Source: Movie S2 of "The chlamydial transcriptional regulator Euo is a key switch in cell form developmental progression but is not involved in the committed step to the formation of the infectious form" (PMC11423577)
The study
The authors express the DNA-binding protein Euo ectopically in Chlamydia trachomatis L2 growing inside Cos-7 cells, using a theophylline (Tph)-controlled riboswitch, and test what this does to the developmental cycle and what happens when the inducer is removed.

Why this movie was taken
It is one of two live recordings (S1 and S2) of Cos-7 monolayers infected with strain L2-E-Euo-BmEc and induced with 0.5 mM Tph at infection. One condition kept Tph; in the other Tph was washed out at 24 h post infection (hpi). The captions are identical; the file order suggests this is the washout, but that is unsure. Green is Clover from the euo promoter (reticulate bodies, the replicating form); red is mKate2 from the hctB promoter (elementary bodies, the infectious form). Single widefield view, 20x objective, one image every 30 min. The last frame is black and labelled 80 hpi; the first shows no clock. No scale bar is visible.

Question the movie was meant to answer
How do the two reporter signals, the inclusions and the surrounding monolayer behave over time under this treatment?

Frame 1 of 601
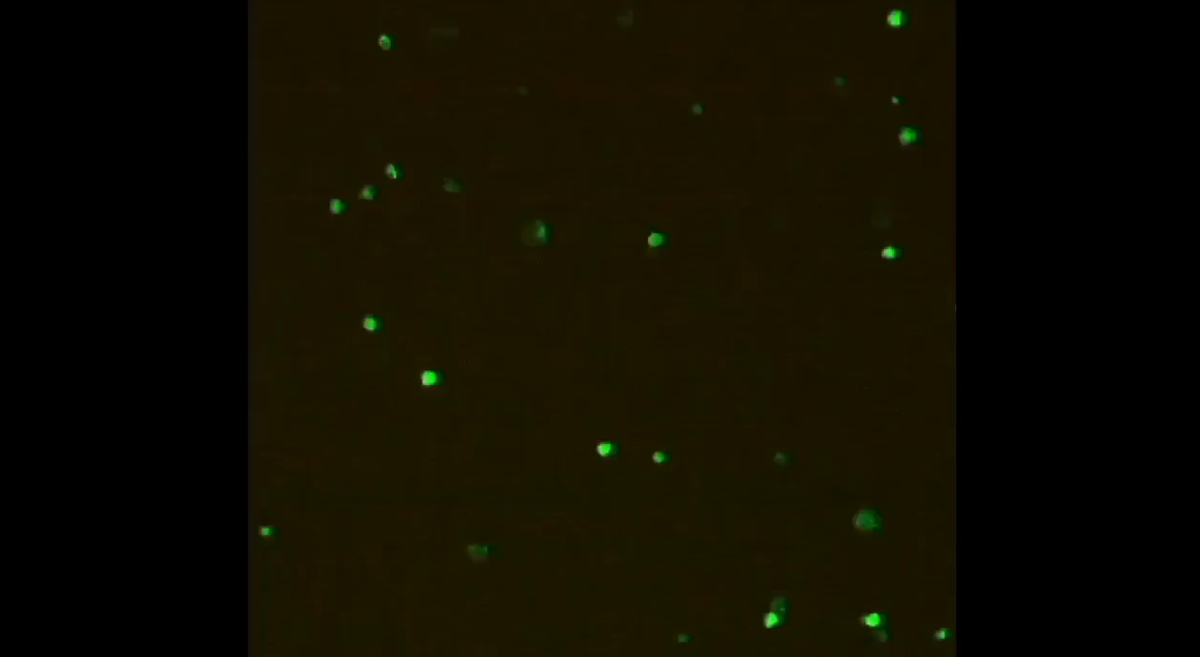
Chlamydia trachomatis is growing inside a monolayer of Cos-7 cells, an obligate intracellular life lived within a membrane-bound vacuole, the inclusion. Normally an infectious elementary body (EB) enters a host cell and converts to a reticulate body (RB), which divides. Some progeny later pass through an intermediate form and become EBs, packing their DNA with histone-like proteins such as HctB, until lysis or extrusion releases them to infect new cells. Clover reports euo promoter activity, typical of RBs, although in a strain with this reporter pair EBs also stay weakly Clover-positive (PMC10134819); mKate2 reports hctB, a late EB gene. Euo is a DNA-binding protein known to repress late genes, so forcing its expression with theophylline tests whether it holds bacteria in the RB state, and washout would test whether they can recover.

At this unclocked start, Clover-channel signal is confined to about 25 scattered bodies, with no convincing separate mKate2 signal. The compact, bright ones could be young, RB-dominated inclusions. Nearly all share a pale edge on the same side, which is a channel offset and says nothing about cell death; the large, diffuse bodies are harder to read and may be collapsed inclusions or rounded, autofluorescent host cells. Growth in place would identify true inclusions. The uninfected host cells carry no reporter, so the dark areas between spots do not show whether the monolayer is intact.

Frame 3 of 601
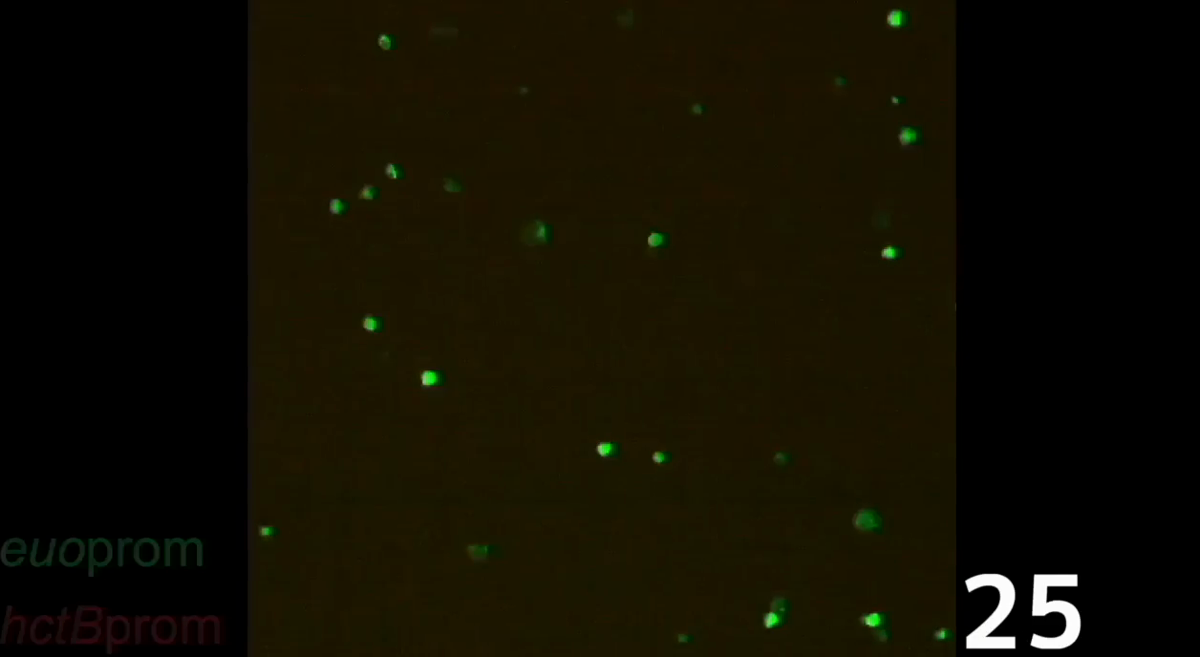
The infection is already about a day old: the clock now reads 25 hpi, so any true inclusions here are mid-cycle, not "young" as I suggested. If this is the washout condition, theophylline left about an hour ago. Euo already made would probably persist for a while, so an immediate response would not be expected.

The bacteria show no visible response yet. The Clover-channel bodies keep the same positions, sizes and relative brightness, and no distinct mKate2 signal has appeared. In uninduced L2 infections, late genes such as hctB are generally coming on by about this age, so a lack of mKate2 would fit Euo holding back EB formation, but without a control or a known detection threshold it does not prove it.

With 601 frames covering roughly 55 hours at one image per half hour, these frames may even repeat a single time point. The lack of growth therefore cannot yet separate inclusions from autofluorescent dead cells.

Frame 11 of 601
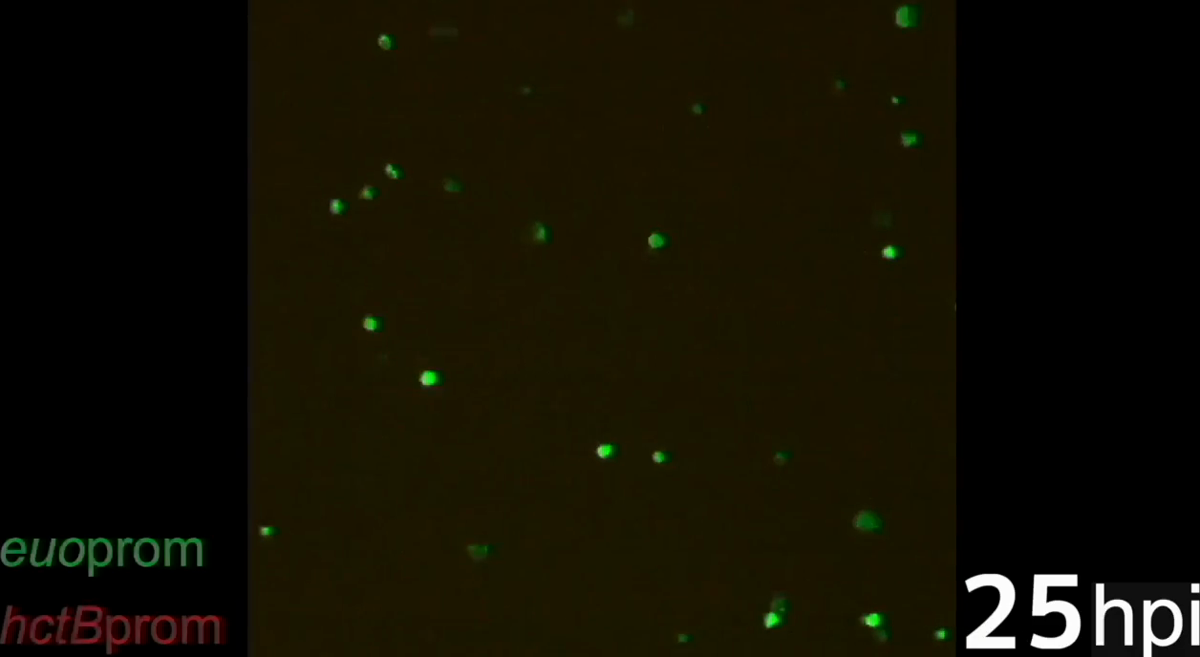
The bacteria show neither measurable growth nor a switch toward EBs over this short stretch, still labelled 25 hpi. Most Clover-channel bodies hold their place and brightness, and no separate mKate2 signal appears. If theophylline has been washed out, lingering Euo, and the time needed to make and mature mKate2, would probably delay any visible response.

A few bodies do change individually. One near the field's edge abruptly becomes broader and dimmer and loses about a third of its Clover, its close neighbour shrinks and loses a similar share, and a diffuse body near the centre loses much of its pale halo. Because their neighbours stay fixed, stage drift cannot explain this. A real loss of signal, and not just spreading, points to rupture of an inclusion or its host cell that lets bacteria or free Clover escape; tilting of a loosely attached, dying cell could add to it. The companion recording, in which mKate2 never appears, shows similar abrupt losses from bright Clover-only inclusions that leave a dim, ring-like remnant.

These changes also show that the frames now span more than one time point, which I had doubted.

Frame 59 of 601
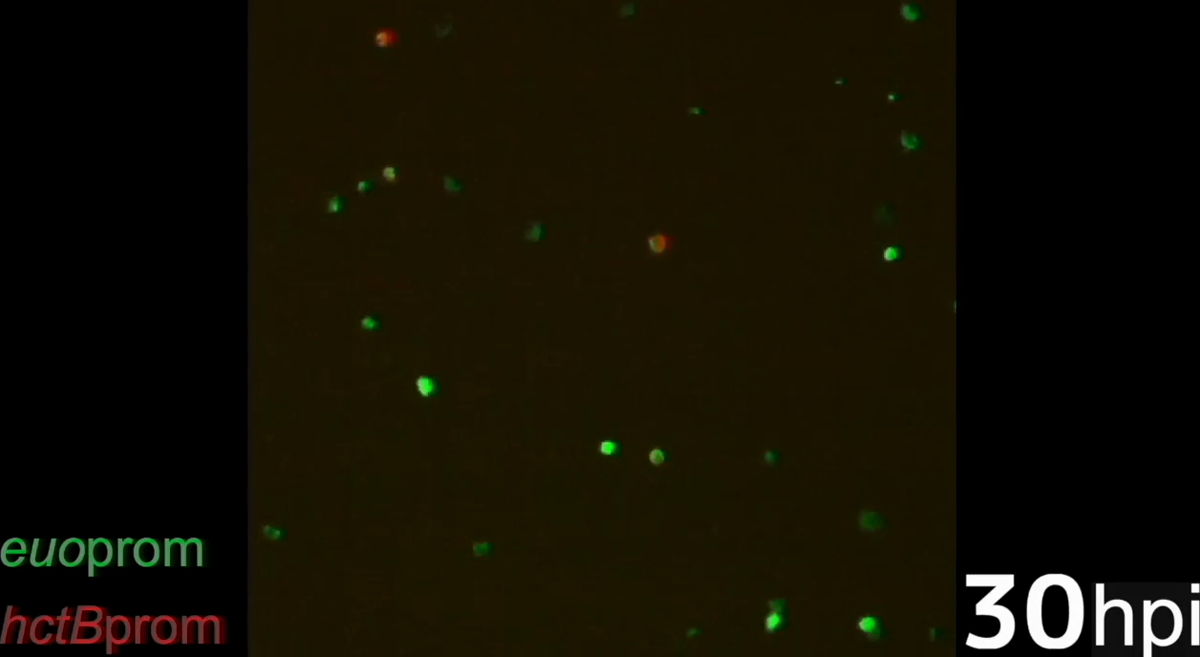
A few inclusions have begun making EBs: the hctB promoter comes on one inclusion at a time rather than across the population. mKate2 appears first in one inclusion near the field's upper edge at about 27-28 hpi and dominates it by 29. A central inclusion follows at 29-30 hpi, and at least one other now looks mixed. Because mKate2 rises selectively while position and size barely change, the two clear converters are living inclusions, not autofluorescent dead cells, which corrects my doubt about these bodies.

Their Clover signal falls by about 40% as mKate2 rises, probably because fewer bacteria drive euo as RBs give rise to EBs. If theophylline was removed, a lag of 3-5 h fits Euo decay plus late-gene expression and mKate2 maturation. Washout is now the likelier condition: in the companion recording of the same strain no body gains mKate2 at any time, as expected if theophylline stayed. Several bright inclusions here remain Clover-dominated, perhaps from uneven Euo levels or developmental age, and a few others lose Clover without gaining mKate2. The dim, diffuse bodies are still unresolved.

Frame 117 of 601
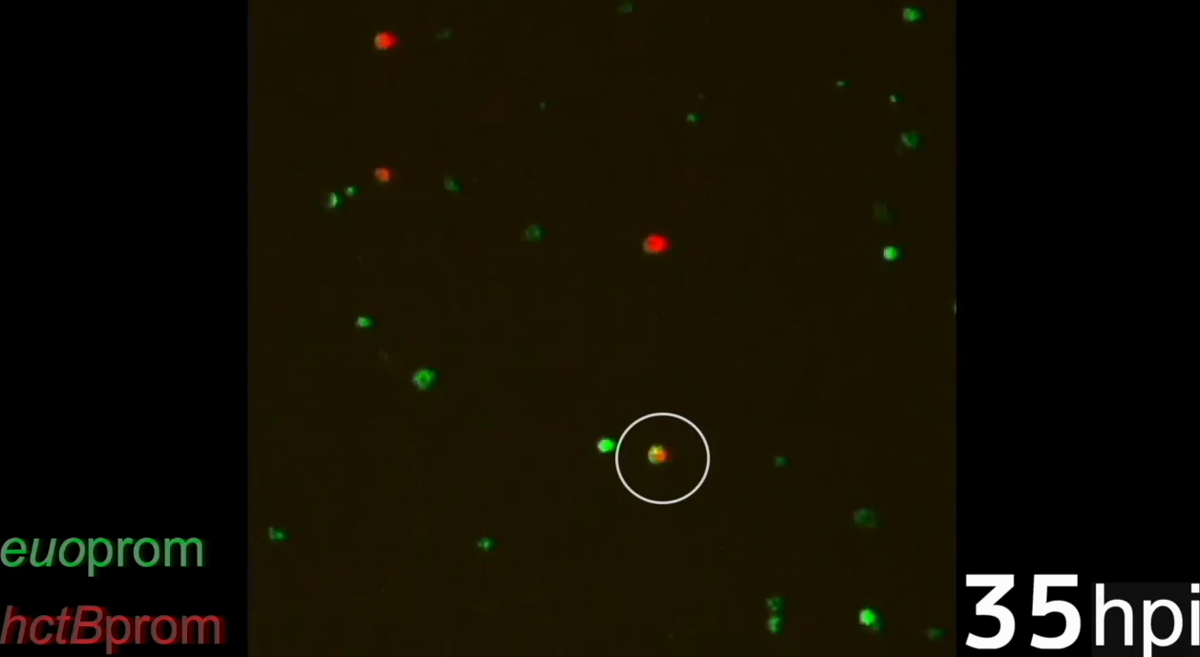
EB formation deepens in inclusions that have already started and spreads to a few more, still one inclusion at a time. The first two converters become strongly mKate2-dominated by about 33 hpi. The mixed inclusion on the left follows between 33 and 35 hpi, and the inclusion the authors circle gains mKate2 while its Clover also rises by about a third, so it probably holds dividing RBs as well as EBs. Its side-by-side signals come from a channel offset, not spatial sorting. The sustained rise fits ongoing conversion plus accumulation of stable mKate2; the central converter also looks slightly larger, though its brightness may exaggerate this.

Most other bodies stay Clover-only, so Euo repression, if washout is lifting it, is not released uniformly. Two bright ones lose Clover without gaining mKate2: one abruptly becomes dimmer and ring-like by 31 hpi, and one near the bottom loses half its Clover within about half an hour near 34 hpi. Neither recovers, so rupture that spills bacteria or free Clover is likelier than loss of focus or conversion. Beside a dim body near the top, one tiny, faint speck appears at about 35 hpi; it is too small to name.

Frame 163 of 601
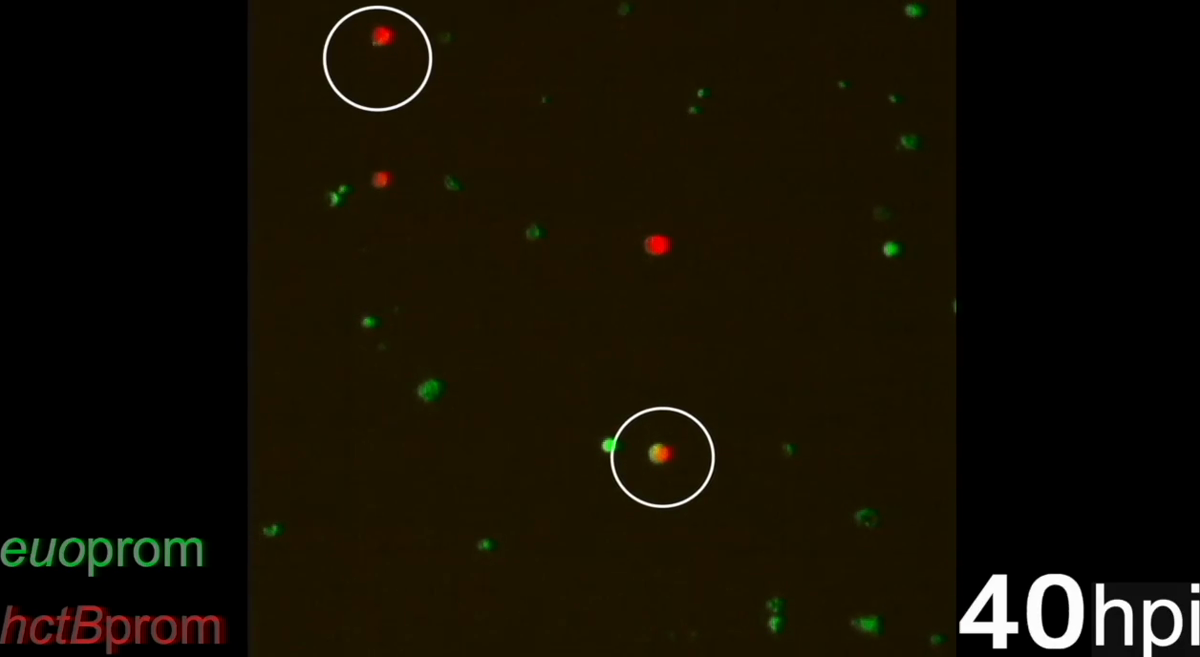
The bacteria recruit no further inclusions into EB production between 35 and 40 hpi: the same four carry mKate2, and no Clover-only body joins them. Within these four the program continues. The central converter and the originally circled inclusion look slightly larger, the latter still keeping Clover beside its mKate2. This fits RBs that go on dividing while some progeny become EBs, although brighter signal alone would also widen the spots. The compact mKate2 signals keep strengthening and give no sign of lysis or release, including in the upper converter the authors now circle.

A late inclusion is growing near the top: the faint speck beside a dim body brightens steadily in place to become a distinct Clover-only spot, which fits multiplying RBs better than debris. In other work with this reporter family, euo-driven signal is first detected about 14 h after infection (PMC10134819), so these bacteria probably began developing around 20-25 hpi.

If theophylline was removed at 24 hpi, 16 hours should be ample for Euo to decline in most bacteria. The original Clover-only bodies are therefore increasingly likely to be nonproductive inclusions or remnants. One near the bottom fits this: at 37 hpi it broadens and loses over a third of its Clover for good, more like rupture than a change of shape.

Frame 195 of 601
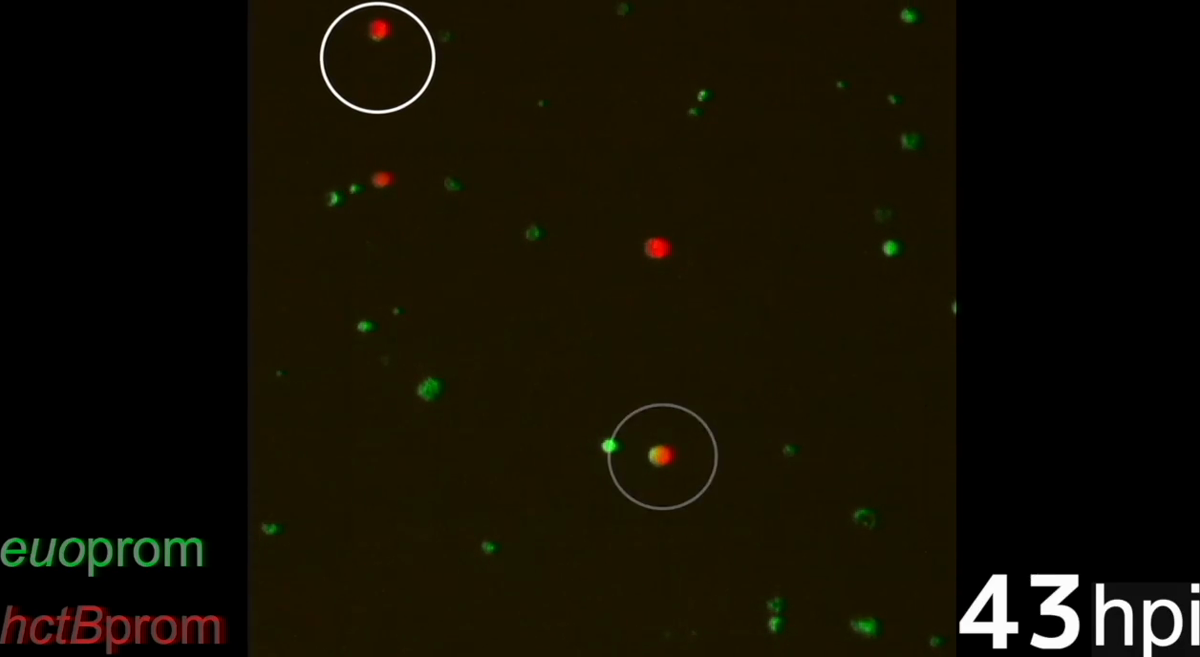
EB-containing inclusions are in a holding phase: the same four carry mKate2 at 43 hpi, none has burst, and no Clover-only body has joined them. The originally circled inclusion still keeps Clover beside its mKate2, so it probably still holds RBs as well as EBs. The central and left converters look marginally broader, too small a change to claim growth. The upper converter has shifted slightly toward the field's edge while staying compact, more like movement or reshaping of its host cell than release of bacteria.

Late inclusions are the part of the infection that is growing. The Clover-only spot near the top doubles in signal between 40 and 43 hpi without gaining mKate2, as expected of multiplying RBs. Two more tiny, faint Clover-channel spots have appeared on the left since about 40-42 hpi and are brightening, so they are probably further late-growing inclusions. Second-round infection is unlikely to explain them, since no mKate2-bearing inclusion has visibly released bacteria and a new inclusion needs many hours to become detectable. The pair of small bodies beside the left converter has drifted apart while nearby bodies stay put, suggesting loosely attached cells or fragments.

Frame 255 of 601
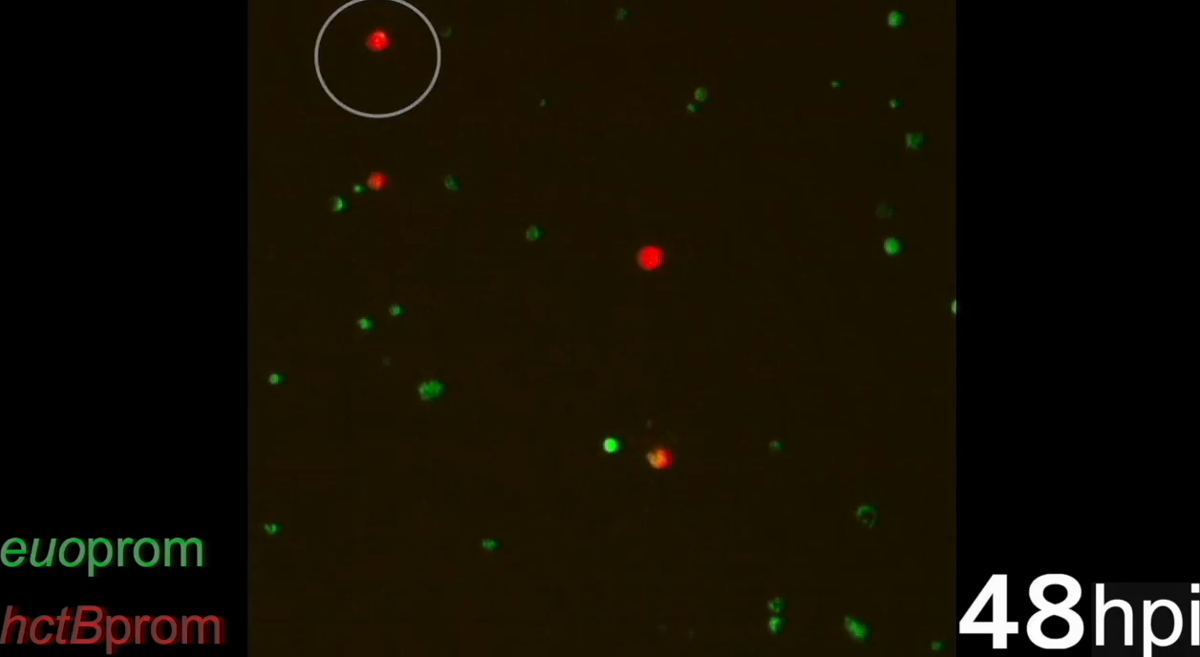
The originally circled mixed inclusion has probably ruptured in part. At 44-45 hpi it abruptly loses about a fifth of its Clover within one imaging interval, its smooth outline becomes notched and patchy, and its mKate2, which had climbed since 30 hpi, stops rising and starts to decline. The other three converters keep or gain mKate2, so bleaching or defocus cannot explain a loss in one inclusion. Release of some bacteria through a broken inclusion and host cell fits best, with the rest left in place. By 48 hpi a first, very faint speck lies beside it; shed material or bacteria that left earlier are both possible.

The two delayed inclusions on the left are growing, most likely as their RBs multiply: their Clover rises about four-fold and ten-fold from 43 to 48 hpi while they stay in place. Neither shows mKate2, as expected of a young, RB-dominated stage. They are probably primary infections that started or resumed growth late, although bacteria from outside the field cannot be excluded.

The central converter becomes somewhat larger and rounder, consistent with continued filling. The upper converter drifts farther into the field, still compact. Most other Clover-only bodies barely change, so their identity remains unresolved.

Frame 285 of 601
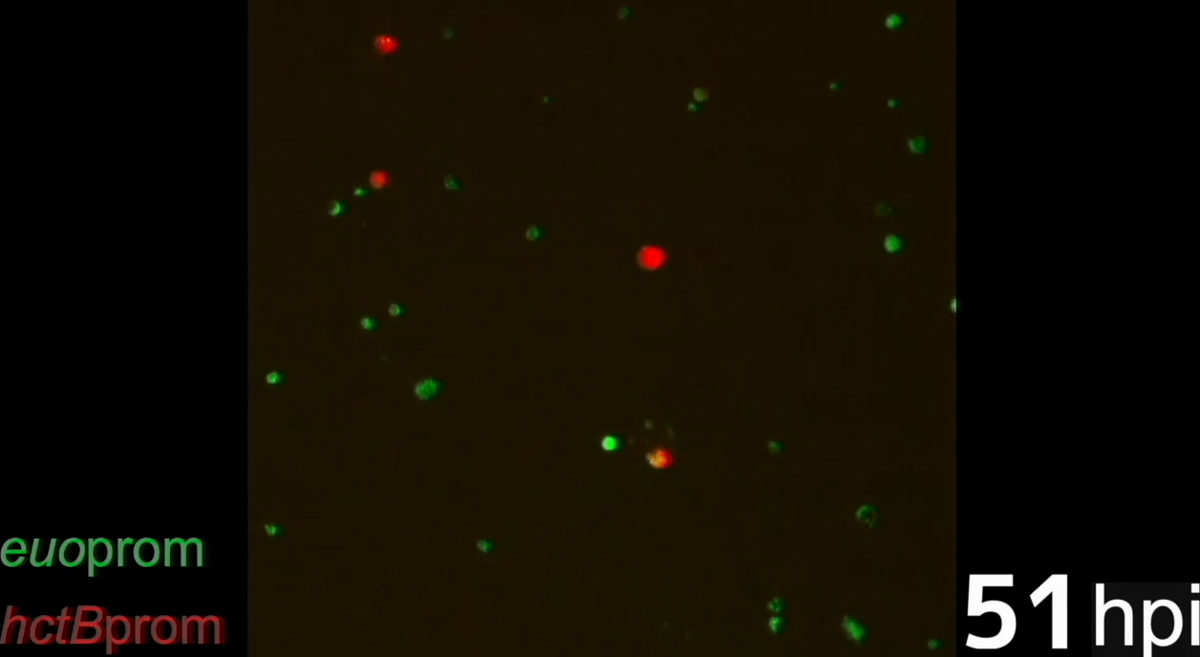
The upper converter has probably ruptured in part, much as the mixed inclusion did at 44-45 hpi. At 50 hpi it loses about half of its mKate2 within one imaging interval and becomes ragged; the signal then recovers only to about three-quarters of its former level. A rounding host cell moving out of focus could explain the part that returns, but a lasting deficit in a stable reporter fits lost bacteria, especially as the left and central converters stay steady.

The mixed inclusion keeps both reporters while its mKate2 slowly declines, and a few very faint specks now lie beside it where only one was visible at 48 hpi. They could be small new inclusions, shed bacteria or host-cell fragments. Coming only 3-6 h after its rupture, they are early for new infections, since euo-driven signal usually needs about 14 h (PMC10134819), so bacteria may have leaked sooner. Steady growth would favour infection.

The delayed inclusions continue: the one at the left edge gains about half again in Clover, its neighbour grows more slowly, and the one near the top shows a first hint of mKate2. No original Clover-only body converts, so removal of inducer, if it occurred, has still not produced a population-wide switch.

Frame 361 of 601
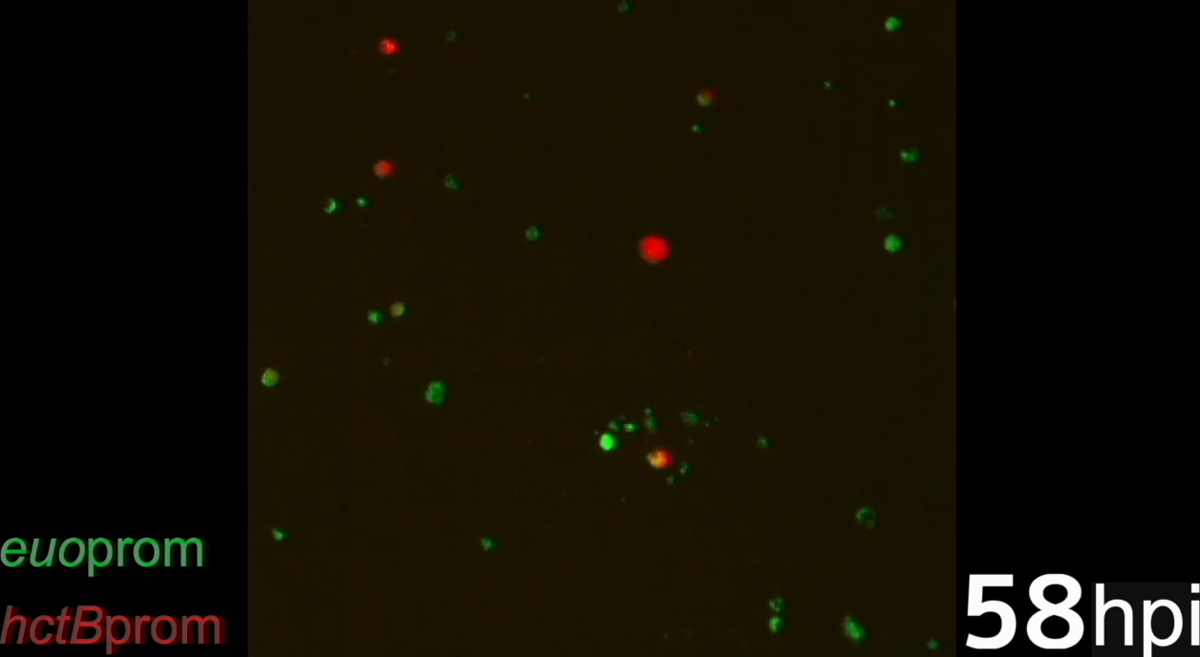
The infection has probably entered a second round: new Clover-positive inclusions are appearing and brightening around the mixed inclusion and its bright Clover-only neighbour. The first faint specks strengthen by 53-54 hpi, and many more join them between 56 and 58 hpi. Clover-only signal that grows and clusters locally fits EBs converting to dividing RBs in nearby cells, better than fragments. The main group becomes visible 11-13 h after the mixed inclusion's partial rupture at 44-45 hpi, close to the roughly 14 h that euo-driven signal takes elsewhere (PMC10134819), so that rupture is the likely source. The first few came too soon for it and may stem from an earlier leak or an unseen parent.

EB formation has also resumed in the late inclusions: the one near the top gains clear mKate2 by 53-54 hpi and the two on the left from about 55. All three first became visible after 35 hpi, so they convert some 13-17 h after appearing, as younger infections that kept to their own schedule. No original Clover-only body converts with them.

The left and central converters hold their mKate2, whereas the upper one keeps losing it slowly, consistent with continued leakage after its break.

